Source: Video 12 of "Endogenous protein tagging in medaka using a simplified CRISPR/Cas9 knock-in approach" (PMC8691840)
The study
The authors use CRISPR/Cas9 with PCR-amplified donor fragments to insert fluorescent protein sequences into endogenous genes of medaka fish (Oryzias latipes), and make a first characterisation of the resulting knock-in lines.

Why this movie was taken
It is part of the test of the mScarlet-pcna line, in which the DNA replication protein Pcna is tagged at its own locus with the red fluorescent protein mScarlet. Skin epithelial cells in the mid-trunk of a living, anaesthetised stage 39–40 embryo, mounted in agarose, were filmed by confocal microscopy. Single panel; the mScarlet-Pcna signal is shown in greyscale. The yellow circle marks the tracked nucleus, from which intensity was measured; other cells are also in view. The clock at top left is in hours:minutes and runs from 00:00 to 20:30; the letter at top right is the authors' cell cycle phase label. Scale bar 15 µm.

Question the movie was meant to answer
How do the level and distribution of mScarlet-Pcna inside one epithelial nucleus change over time, and can they be related to cell cycle phase?

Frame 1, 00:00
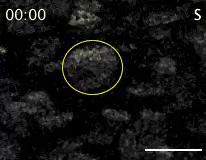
The tracked skin cell is labelled as already in S phase, copying its genome, and the tagged protein is part of the machinery doing the copying. Pcna is a three-subunit ring that clamp loaders close around DNA, where it holds the replicative polymerases on their template and recruits repair and chromatin-assembly factors. From work in other cells, free Pcna spreads through the nucleoplasm in G1 and G2, while loaded Pcna gathers into foci in S phase, fine and numerous early, fewer and coarser late; when the nuclear envelope breaks down, it disperses through the cell. Because mScarlet sits at the endogenous locus, its intensity should follow native Pcna abundance and its texture where the clamp is engaged.

Here mScarlet-Pcna fills a broad nucleus, roughly 13 µm across, with weak, grainy signal, stronger on one side and with a few small specks that may be replication foci. A dimmer patch may be a nucleolus, which largely excludes Pcna. At this signal level the texture alone does not establish S phase or its stage; clearer foci later would support the label. Most neighbours are also dim, but one nearby nucleus is brighter with dark gaps, so Pcna content probably differs between these epithelial cells, through cycle position or focal depth.

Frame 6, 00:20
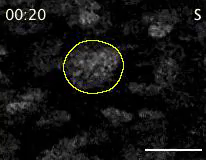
The tracked cell is still in S phase by the authors' label, and its Pcna now looks somewhat more like a replicating pattern. Small specks of mScarlet-Pcna lie across much of the nucleus at 00:20, instead of mostly along one side. These could be clusters of replication forks with clamps loaded. In other cells, individual foci last from tens of minutes to about an hour, disappearing as stretches of DNA are finished while new ones assemble nearby, so some reshuffling within 20 minutes is plausible. The specks are still barely above the noise and cannot be followed one by one, so they support the label only weakly.

The dim patch I suggested was a nucleolus shifts by 00:10 and is no longer distinct at 00:20, which weakens that reading; a slightly different optical plane is a simple alternative. Focus probably also explains why the bright neighbour fades while another nucleus brightens, rather than rapid Pcna turnover. The tracked nucleus keeps its size, with no sign of leaving S phase.

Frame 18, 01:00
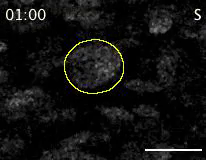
The tracked cell stays in S phase by its label, and over these 40 minutes I see no step in Pcna level or pattern that would mark progress through it. Small specks of mScarlet-Pcna come and go, including a brighter one at 00:30 and another near the nuclear centre at 00:50, but none can be followed reliably through successive frames. Clamps unloading from finished DNA and reloading at newly firing origins could produce this turnover, but so could noise at such low signal.

The signal is again stronger in one half of the nucleus, so the more even spread I noted at 00:20 was probably not a step toward a replicating pattern. A nucleus lying slightly tilted through the optical section would explain the lopsidedness. By 01:00 mScarlet-Pcna looks somewhat fainter, as do some neighbours, so focus is likelier than Pcna loss; the protein is generally long-lived in other cells. The nucleus keeps its size and rounded outline, with no sign of mitosis.

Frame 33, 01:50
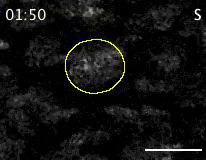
The tracked cell is still in S phase by its label, and mScarlet-Pcna now gives slightly better evidence of local clustering. From 01:30 to 01:50 a brighter patch, a micrometre or two across, stays in the half of the nucleus that was dimmer at 01:00, though its shape and exact position change. A second patch, clear at 01:30, has blurred into the surrounding signal by 01:40. Lasting through three frames, the first patch is less easily dismissed as noise. It may be a group of neighbouring replication forks holding loaded clamps, with Pcna recruited from the nucleoplasm rather than newly made, but chromatin moving into focus could look similar.

The overall bias has moved from one flank, at 01:00, to the upper half, which is about one and a half times as bright as the lower half at 01:30–01:40. A fixed tilt, my earlier explanation, is therefore no longer enough; the nucleus or focal plane must also shift, or Pcna redistributes. The nucleus keeps its size and shows no clear rise in overall Pcna. Sharp, numerous foci are still missing, so the stage of S phase remains open.

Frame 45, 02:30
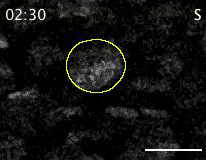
The tracked cell is still in S phase by its label, and its nucleus is probably turning or rocking in the optical section rather than reorganising its Pcna. The patch I followed to 01:50 is gone by 02:00, within the lifetime of replication foci in other cells but too brief to identify it as one. The brighter zone then crosses the nucleus as one broad domain: it lies on an upper flank at 02:00, evens out at 02:10, and by 02:30 fills the lower half, where mScarlet-Pcna is about two thirds brighter than in the upper half. Clumps about a micrometre across stand out there, but they contrast with their surroundings no more strongly than the patches before 02:00, so I would not read them as clamps gathering at newly firing origins.

Overall nuclear signal also rises by about a quarter between 01:50 and 02:30. The nearer of the two elongated nuclei just below brightens by a similar fraction, so a shared change of optical depth explains the gain better than new Pcna. Redistribution from the free nucleoplasmic pool remains possible, but the tracked nucleus keeps its size, and sharp foci that would stage S phase are still missing.

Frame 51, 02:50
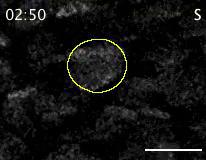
The tracked cell is still in S phase by its label, but its mScarlet-Pcna no longer sits in the bright lower zone of 02:30. By 02:40 the band across the lower half has broken up, leaving signal along the lower edge. By 02:50 brighter patches lie near the nuclear rim, at one upper flank and along the opposite lower edge, around a dimmer interior. In mammalian cells, mid-S-phase forks gather at the nuclear periphery and around nucleoli, where later-replicating chromatin lies, so this could be the start of such a shift. Two faint, discontinuous frames are too little to stage the cell.

A different optical level through the nucleus could also expose more rim. The elongated nuclei below stay in place but look more diffuse by 02:50, and other faint nuclei become more visible, so the depth change I suspected at 02:30 is probably continuing. The tracked nucleus keeps its size, and its fall in brightness, by about a fifth, need not mean Pcna loss.

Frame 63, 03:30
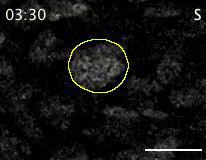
The tracked cell is still copying DNA by its label, but its Pcna makes no clear step toward a focal pattern. The rim-weighted arrangement of 02:50 did not develop, so my suggestion of a shift toward peripheral, later-replicating chromatin now looks unlikely. Instead, a bright clump forms at the upper flank at 03:00, several patches occupy the upper half at 03:10, and by 03:30 a mottle with dark gaps runs through the interior and into the lower half. Loaded clamps clustered on replicating chromatin could look like this, but the mottle has no more local contrast than earlier frames, and its clumps do not keep their places from one frame to the next. Noise over freely diffusing Pcna would look much the same.

The bright zone has again swung from the upper half toward the lower, as it did before 02:30, which favours a nucleus rocking in the optical section over Pcna moving between replication sites. The nucleus is also about 30% brighter than at 02:50. Rounded nuclei on either side sharpen by 03:30 while the elongated ones below fade slightly, so a change of optical level probably contributes, and I would not infer Pcna synthesis.

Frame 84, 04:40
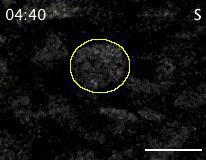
The tracked cell has now spent at least 4 h 40 min in S phase by its label, plausible for vertebrate somatic cells, where genome copying often takes six to eight hours. The mScarlet-Pcna mottle of 03:30 remains to 03:50, with its strongest signal across the middle and lower half. It gains no contrast, and individual clumps still cannot be matched between frames, so its persistence adds little evidence that clamps are clustered on replicating chromatin.

From 04:00 the nucleus dims gradually, by about a quarter in all. Signal lingers on the lower right flank to 04:30, then by 04:40 is weak throughout, with a faint upper zone and one small patch near the lower edge. Clamps unloading from finished DNA should return Pcna to the nucleoplasm rather than remove it, so unloading alone would not explain the dimming. Slow drift in depth or bleaching is likelier than Pcna destruction, although the elongated nuclei below dim less. The nucleus keeps its size, and neither late-S foci nor mitotic dispersal appears.

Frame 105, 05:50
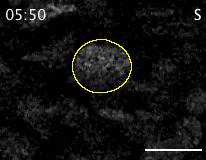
The tracked cell is still in S phase by its label, and its nucleus is regaining Pcna signal. mScarlet-Pcna is a dim, fairly smooth haze to 05:00, brightens from 05:10, and by 05:50 is more than a quarter brighter, as a mottle of small bright specks and dark gaps across the upper two-thirds of the nucleus. This recovery corrects my 04:40 reading: bleaching or Pcna destruction cannot be the main cause of that dimming, so a change of optical depth is likelier.

The specks are no more numerous or contrasted than at 03:30 and still change from frame to frame, so they do not show the many small foci that in other cells typify earlier S phase. The signal is biased upward from about 04:50, longer than previous biases, and the upper half is about twice as bright as the lower at 05:20–05:30, which probably reflects a tilted nucleus. The elongated nuclei below do not brighten in step, so some real Pcna gain remains possible. Nothing suggests exit from S phase.

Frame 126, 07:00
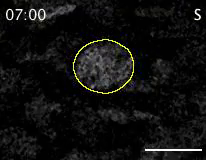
The tracked cell is still in S phase by its label, now at least seven hours in, and its nucleus shows more mScarlet-Pcna than at any earlier time. The signal keeps rising to about 06:40, to roughly one and a half times its level at 05:00, and then eases slightly. The upper bias lasts to 06:30 and is nearly gone by 07:00. From 05:30 to 07:00 the upper half ends about as bright as it began, while the lower half almost doubles to match it. Most of the gain therefore probably comes from the nucleus settling flat in the optical section, not from replication spreading across it.

Some true Pcna gain remains possible, since the elongated nuclei below brighten by only about a tenth. In human cells with tagged endogenous PCNA, its level rises at entry into S phase (PMC5464964), so a later start of replication than the label says cannot be excluded. The mottle, with short clumps across the middle at 06:50 and a network of specks and gaps at 07:00, has no more local contrast than before, and single foci still cannot be followed. The few large foci typical of late S are not yet visible.

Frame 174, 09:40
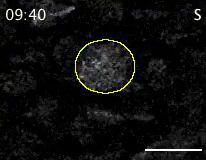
The tracked cell is still in S phase by its label, now for at least 9 h 40 min, longer than the six to eight hours I quoted. Slow replication is possible, but the label alone cannot show that forks are active throughout.

Its Pcna is beginning to concentrate locally. The mottle is fairly even at 07:20, then strengthens on one flank by 07:50. A brighter clump lies between that flank and the nuclear centre at 08:20, a broader patch at 08:40, and several short, bright specks at 09:10 and 09:40. Individual specks still cannot be matched, but the region stays enriched for nearly two hours, longer than most earlier patches. Clamps may be accumulating on a chromatin domain where origins fire in succession, possibly an early step toward the fewer, coarser foci of late S.

A tilted nucleus could also produce this bias. Overall Pcna signal and nuclear size change little, and discrete large foci have not formed.

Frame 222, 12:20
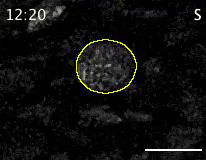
The tracked cell is still in S phase by its label, now for at least 12 h 20 min, and its Pcna is beginning to form specks that hold their places, the first texture here that behaves like replication foci. The enrichment on one flank evens out by 10:00, so it was not the steady accumulation I suggested at 09:40. mScarlet-Pcna then forms clumps at 10:30, a smoother haze at 11:00, and a sharper network with many small dark gaps at 11:20.

From about 11:50 the fine pattern carries over from one frame to the next better than before. By 12:10 several bright specks stand out, more of them on one side of the nucleus, and local contrast has risen by about a third; roughly half the specks have a near match ten minutes later, well above chance. At 12:20 the nucleoplasm between them is dimmer. Clamps concentrating on fewer, longer-lasting replication sites, drawn from the free pool, would produce this, although a depth change could also dim the nucleus, and the straight, bar-like shapes at 12:20 may be partly compression. Large late-S foci are not yet present, and the nucleus stays rounded and intact, without mitotic dispersal.

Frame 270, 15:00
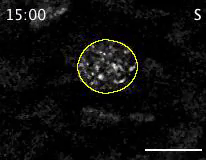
The tracked cell now shows the clearest sign of DNA replication so far: its Pcna gathers into discrete, lasting foci, as expected in mid to late S phase. They build gradually. The individual bars of 12:20 do not keep their shapes, but the granularity persists, and from 12:50 to 13:20 many recurring specks crowd one side of the nucleus. By 13:40–13:50 they spread across it, and a short streak appears along the lower edge; by 14:00 several bright foci stand out.

A focus below the nuclear centre, one near the rim and the curved streak can be matched from 14:00 to 15:00 and end up brighter or larger, while another near the upper rim fades. By 15:00 local contrast is about twice that at 11:00. Foci up to about 1.5 µm across probably contain many neighbouring forks on later-replicating chromatin, with the curved streak perhaps following its border. The gaps between them darken, suggesting that loading draws down free Pcna.

Neighbouring nuclei stay diffuse, so focus alone is an unlikely cause. The contrast also suggests that much of the mottle before about 11:50 was early S phase or largely unbound Pcna.

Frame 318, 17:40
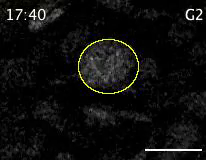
The cell is finishing DNA replication and releasing its Pcna clamps, so the protein returns from replication sites to the nucleoplasm. mScarlet-Pcna foci are most contrasted at 15:40, then thin to fewer, coarser sites by 16:40 as the haze between them rises. A central dot and the streak near the lower edge are among the last left at 17:10, one small dot remains at 17:30, and by 17:40 a nearly smooth haze fills the intact nucleus. Total nuclear signal at 17:30 is about what it was at 15:40, so Pcna is redistributed rather than destroyed; the unloader Atad5 probably removes rings from finished DNA.

Three sites hold Pcna for much longer than a typical focus: the lower streak from 13:50 to 17:10, and the spots below the centre and at the rim from about 14:00 to 16:50. Forks probably fired in succession within late-replicating domains. Neighbours change little, making focus an unlikely explanation.

The label reads S/G2 at 15:40 and G2 from 15:50, while foci are still strong. The authors mark this transition at peak spread of pixel intensity, as done in human cells (PMC5464964). By loss of the last focus, used in HeLa cells (PMC3447815), S phase ends nearer 17:40, so replication probably continues under the G2 label. The present haze also resembles earlier frames, strengthening the suspicion that much of that Pcna was unbound.

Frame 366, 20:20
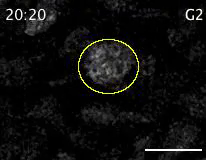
The cell holds its Pcna unbound through G2, then probably begins preparing for mitosis. No replication foci return from 17:40 to 20:20. mScarlet-Pcna stays a smooth haze, mostly dimmer from 18:10, by about a fifth against the focus-rich period, which supports placing the end of replication near 17:40. At 18:30 a bright, elongated body lies against the nucleus in one frame only, probably a different cell passing through.

The nucleus stays about 13 µm across to 19:50, brightens from 20:00, and shrinks to about 12 µm at 20:10 and 11.5 µm at 20:20. Its outline is then sharper, and Pcna forms a brighter network around dark gaps. Condensing chromosomes would probably exclude free Pcna and squeeze it into the spaces between them, as in prophase, while the smaller nuclear volume, perhaps 30% less, concentrates it. In HeLa cells nuclear area also falls slightly at entry to prophase (PMC10338514). The meshwork looks unlike the discrete late-S foci, so renewed replication is less likely.

Pcna remains confined, so the nuclear envelope still appears to act as a barrier. Some neighbours also sharpen, so a shift in depth may contribute. The shrinkage spans two frames, but the meshwork rests on one; dispersal of Pcna through the cell would confirm mitotic entry.

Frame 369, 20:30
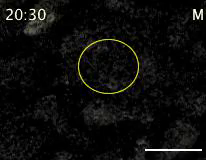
The cell has entered mitosis, probably because its nuclear envelope has broken down and let free Pcna spill into the cytoplasm. Within ten minutes the bright, compact nucleus of 20:20 is gone. Only a faint, patchy mScarlet-Pcna haze remains in its place, without a nuclear border. The previously dark surroundings become hazier in a zone reaching about 14 µm from the nuclear centre, while the tissue beyond does not change. This fits one cell's cytoplasm receiving the protein, a territory nearly 30 µm across, and would not be expected if the nucleus had simply left the optical plane. Several neighbouring nuclei stay visible, so a tissue-wide loss of focus is unlikely. Wholesale Pcna destruction is a less likely explanation than dispersal.

This supports my prophase reading of the contraction and meshwork at 20:20, and the authors' label is now M. It comes about 2 h 50 min after the last focus was lost, against a little over two hours in HeLa cells (PMC3447815). Chromosomes are unlabelled and the movie ends here, so division itself is not shown. In this cell, foci followed by haze and then dispersal mark late S, G2 and mitotic entry more clearly than intensity alone.

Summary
Pcna is a ring loaded around DNA to hold polymerases at replication forks. Its distribution therefore reports replication, while its nuclear confinement reports an intact envelope. From 00:00 to about 11:50 the tracked skin cell, labelled S, kept mScarlet-Pcna in its nucleus as a weak, shifting mottle. Its bright side swung between the upper and lower halves until about 07:00, probably because the nucleus tilted, and its texture was no stronger than the later G2 haze, so early replication is possible but unproven. From about 11:50 specks began to hold their places, at first more on one side. By 14:00 they were bright, lasting foci, and the spaces between them darkened, as expected when clamps concentrate on later-replicating chromatin. Contrast peaked at 15:40; foci then thinned while the haze rose, and the last dot went between 17:30 and 17:40, with total signal almost unchanged, so clamps were probably released. Pcna stayed diffuse through G2. After 19:50 the nucleus shrank from about 13 to 11.5 µm, with a meshwork at 20:20, probably prophase. At 20:30 the nuclear signal collapsed while haze rose over a cell-sized area, as expected from envelope breakdown. Division itself was not seen.

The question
The movie answers this partly. Distribution relates well to phase late in the cycle: growing, lasting foci from about 11:50 to 17:10 mark S, smooth haze from 17:40 marks G2, and dispersal between 20:20 and 20:30 marks mitotic entry. The authors' S/G2 label at 15:40 marks peak spread of pixel intensity, nearly two hours before the last focus disappears. Before about 11:50 the pattern does not independently establish S phase or its stage. Level adds some information. It swung widely before 06:00 as the nucleus tilted, averaged about a fifth higher during the focus-rich hours, fell by about a fifth in G2, recovered after 19:50 and collapsed at M. It showed no lasting decline before G2, unlike a non-dividing skin cell the authors label G1, which loses about half its signal in 18 hours. Depth and bleaching limit this comparison, and one cell cannot establish reliability.

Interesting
1. The cell is labelled S for over 15 hours, but specks persist for less than six hours and bright foci for little more than three. HeLa S phase averages about seven hours (PMC3447815). Replication may be slow, or the early period may include G1 or a pause. I am confident of the contrast, not its cause. EdU pulses in fish carrying a G1 reporter, with brighter, deeper z-stacks, would test this.

2. Three sites, a streak near the lower edge, a spot below the centre and one at the rim, keep Pcna for about three hours. Origins may fire in succession within late-replicating heterochromatin domains. My confidence is moderate, since separate foci could appear in turn at one place. Faster imaging with a heterochromatin marker, then sequential EdU and BrdU pulses, would distinguish these.

3. The nucleus contracts before Pcna disperses, and a meshwork appears at 20:20. Chromosome condensation may exclude free Pcna while the envelope still holds it. My confidence is moderate for the contraction, which spans two frames, and low for the meshwork, which rests on one. Histone and lamina or nuclear-import reporters, imaged every minute in three dimensions, would show the order.

